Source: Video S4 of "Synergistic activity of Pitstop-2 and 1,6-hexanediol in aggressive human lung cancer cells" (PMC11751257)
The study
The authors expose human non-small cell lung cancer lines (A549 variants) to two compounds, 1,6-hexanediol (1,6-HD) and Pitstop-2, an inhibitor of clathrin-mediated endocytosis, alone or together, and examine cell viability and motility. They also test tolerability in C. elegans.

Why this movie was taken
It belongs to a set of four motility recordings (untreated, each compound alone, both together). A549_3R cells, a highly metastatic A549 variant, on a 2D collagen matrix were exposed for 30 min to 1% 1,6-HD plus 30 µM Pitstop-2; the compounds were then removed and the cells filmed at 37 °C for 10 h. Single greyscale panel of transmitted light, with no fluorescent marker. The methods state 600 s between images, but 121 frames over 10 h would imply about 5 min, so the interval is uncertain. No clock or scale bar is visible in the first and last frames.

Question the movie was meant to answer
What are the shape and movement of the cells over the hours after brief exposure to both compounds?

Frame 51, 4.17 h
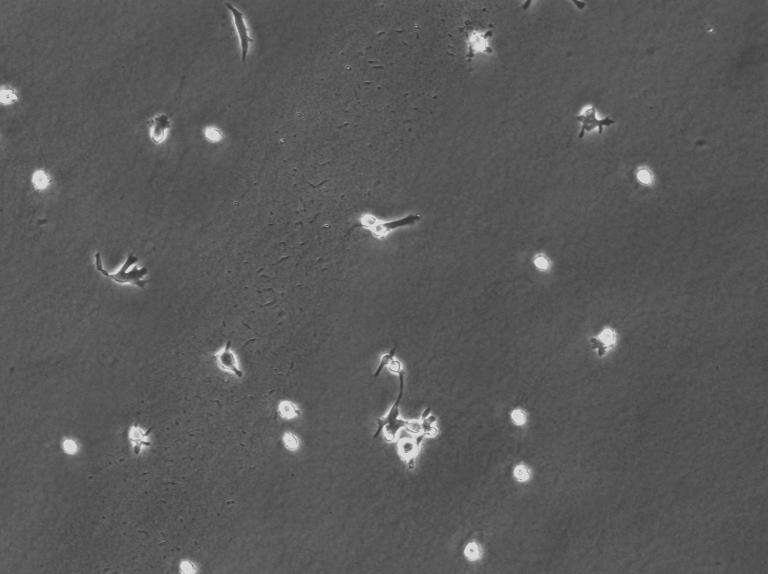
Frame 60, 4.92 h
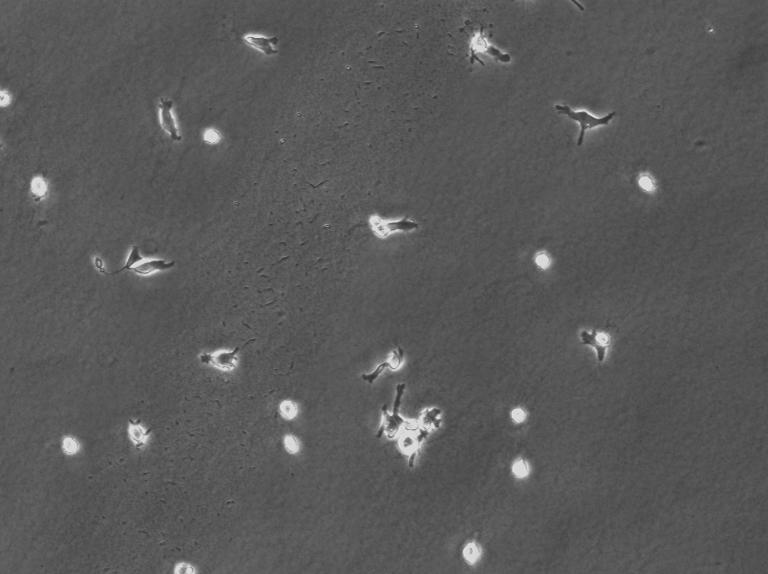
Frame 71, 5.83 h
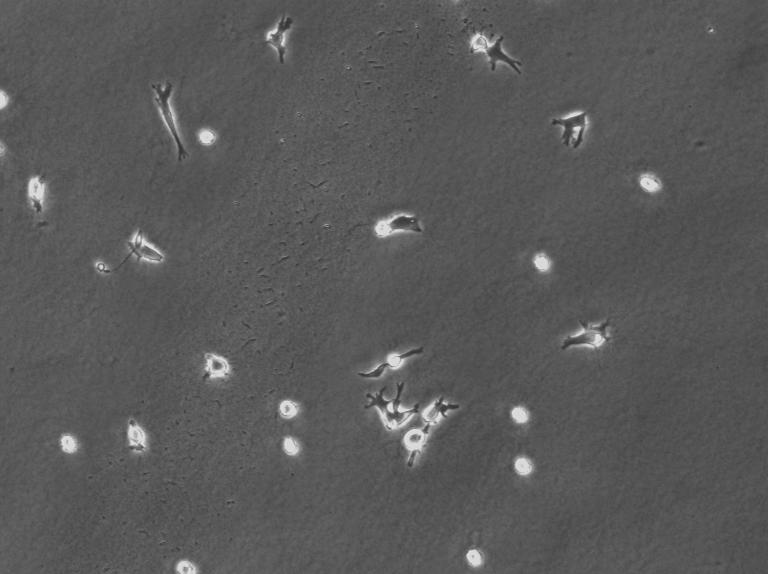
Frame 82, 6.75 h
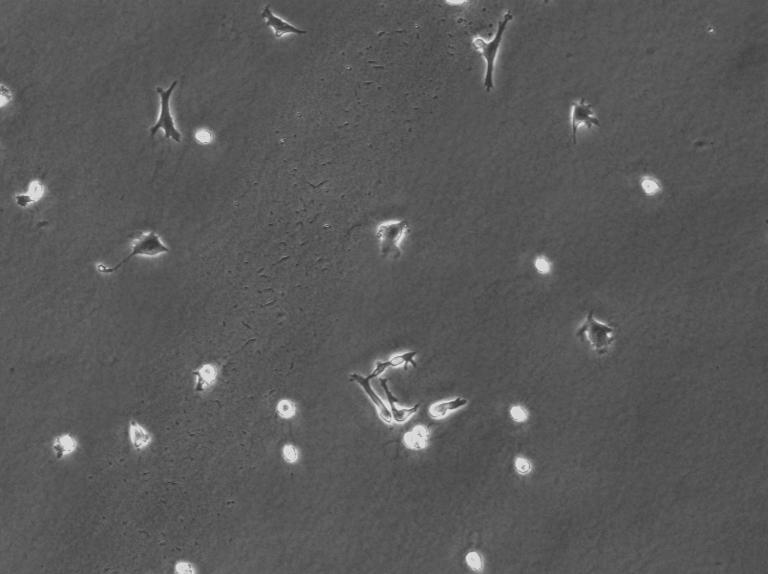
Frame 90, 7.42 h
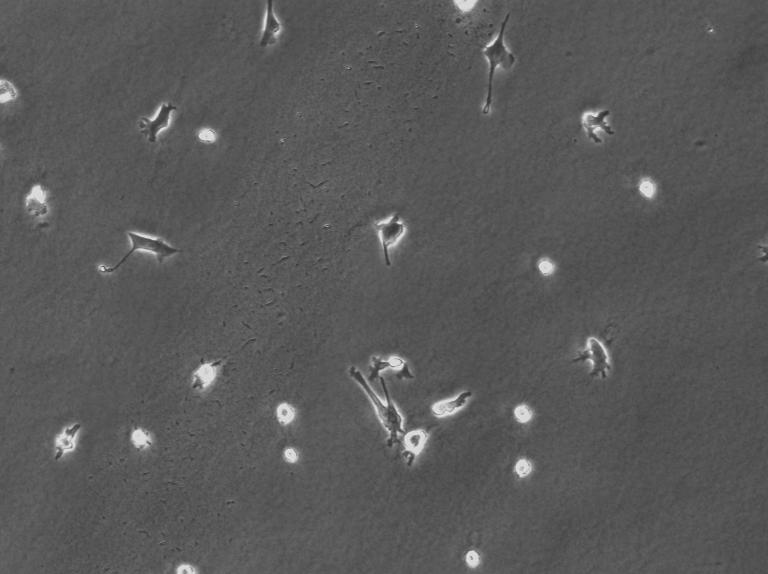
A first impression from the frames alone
A trailing arm thins almost to nothing, then becomes a thick tail again. Seen: from about 4.5 to 6.7 h the tip looks nearly isolated from the body, joined at most by a very thin thread. From about 6.8 h a definite dark tail joins body and tip again, and by 9.4-10.0 h it is a stout, continuous tail. The tip moves less than a cell diameter. The notes treat this as one failed release; the regrowth in width is unexplained. Inference: cytoplasm may have flowed back into a surviving tube, or the body may have grown a new process back along its old track to an abandoned fragment. The first would make the tip a reusable anchor, the second implies recognition of, or guidance by, the cell's own remnant.

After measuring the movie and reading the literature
A cell's stretched tail thins, then darkens again
A crawling lung cancer cell stretched one arm into a hair-thin thread ending in a swollen, stuck tip, and over the next hours the thread darkened again into a clear tail while the tip shrank; one more cell in another movie went through the same cycle and a third began it.

What cannot be tested comes first: whether the thread is an open tube, which way material flows and whether the tip keeps its adhesions. The movies are unlabelled phase contrast, so mechanism is inference.

A crawling cell usually pulls its rear off the substrate. In this one A549_3R cell an arm stuck instead. From frame 49 it necked and beaded, leaving a swollen tip joined to the body by a fine line. By eye the line is present in every frame; by measurement it stands above empty background in 60 of 64 frames near the tip, and at 64-93% of positions in even frames 62-82. Isolation of the tip is therefore not supported, though a sub-pixel break is not excluded.

The thread then regained contrast: darkness 11-12 grey levels at frames 62-72, 36 at 96 and 32-34 at the end; width times darkness rose from 25-29 to 64-70. Width stayed near 2 pixels, the resolution limit, so 'stout' overstates it. Background texture was steady to frame 110, so focus is not the cause. The tip shifted about 10-13 pixels while its bright area fell from 218 to 34 pixels.

From frame 84 to 96 both halves darkened together, which fits refilling of a surviving process better than growth from the body. Against simple drainage of the tip, frame-to-frame changes in tip and thread do not correlate, the body-side half later faded, and halo loss may be flattening. Shortening is not cleanly excluded. At frames 109-115 a branched front ran from the body along the tail, so protrusion along the tether probably also occurs, after the first darkening.

Of three tethered tips followed, chosen by eye, two completed the cycle (this one and one in Additional file4, probably Pitstop-2 alone) and one had begun it when its movie ended (Additional file2, probably untreated). None was noticed in sampled frames of file3. In the file4 cell the neck was unresolved at frames 74-84, so regrowth is possible there, and at least two other arms broke into beads and were not recovered. The behaviour is thus not confined to the combined treatment, but no rate was counted.

The source text read, Fig. 2 and the supplement do not mention it. The nearest opened paper, PMC7614879, describes respreading along surviving retraction fibres after mitosis. What remains new is a modest case: the same kind of fibre reuse in one arm of a migrating cell.

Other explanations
1. Fragment severed, body regrows a process onto it: about 10% in the main cell. For: thread signal is weakest at frames 59-76; front along the tail at 109-115. Against: a line is visible throughout and darkening came before that front. In file4 the neck is unresolved at frames 74-84, so there severing and regrowth cannot be told from a surviving tether.
2. Protrusion along a surviving fibre without flow from the tip: about 30% as main cause of the darkening; it is the likely account of the 109-115 front and of the bodyward bulge in file2. Not exclusive of the best explanation.
3. Slackening or shortening of a stretched arm (same material, shorter tube): about 10%. Measured lengths are too noisy to exclude it; hand anchors show no clear shortening.
4. Focus or halo artefact: about 3%; texture is steady.
5. Specific to the combined treatment: unlikely, since one cell in file4 completes the cycle and one in file2 begins it; labels are inferred and no rates were counted.
6. Later tail ends at a different site: not supported; tip tracked with about 10-13 px of movement.

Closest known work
Nearest: PMC7614879 (opened; Ganguli 2023) states that daughter cells respread along retraction fibres that persist through mitosis. Same: a surviving stuck fibre guides regrowth to the old site. Left as new here: a single arm of a non-dividing, migrating cell that thins, keeps a swollen tip and darkens again.
PMC7617726 (passages read; migrasome review): retraction fibres are anchored tubes about 100 nm thick on which cytoplasm-containing swellings form. Differs: those are released or taken up; the passages read do not describe refilling.
PMC10427768 (passages read; A549 tunnelling nanotubes): vesicles and mitochondria travel in thin, non-adherent tubes between two A549 cells. Differs: here one cell and a tip that stays at one site.
PMC4167701 (abstract only): lamellipodium advance along filopodia matures shaft adhesions; leading edge, not tail.
Ten searches gave no exact match, but the search covers titles and abstracts only.

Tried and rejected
Automatic body-mask tracing and the first hand-anchored trace took wrong paths in many frames; not used. In the untreated movie the null for single positions was contaminated by other cells (95th percentile 23.3), so no position there passed it; that case rests on the images and on a noisy bodyward-half depth (2-4 at frames 50-58, then 7.2, 3.4, 8.0 at 59-61). Drainage tested by differenced correlation: no support. Widening tested by half-maximum width: none. File4 neck measure starts only at frame 90 with hand-placed, changing segments: 30 (90), 31 (94), 25 (98), 11 (100), 38 (102), 45 (104), 14 (118), 22 (121); the dip at 100 does not fit a smooth refill, and the earlier rejoining at 84-88 is judged by eye only.

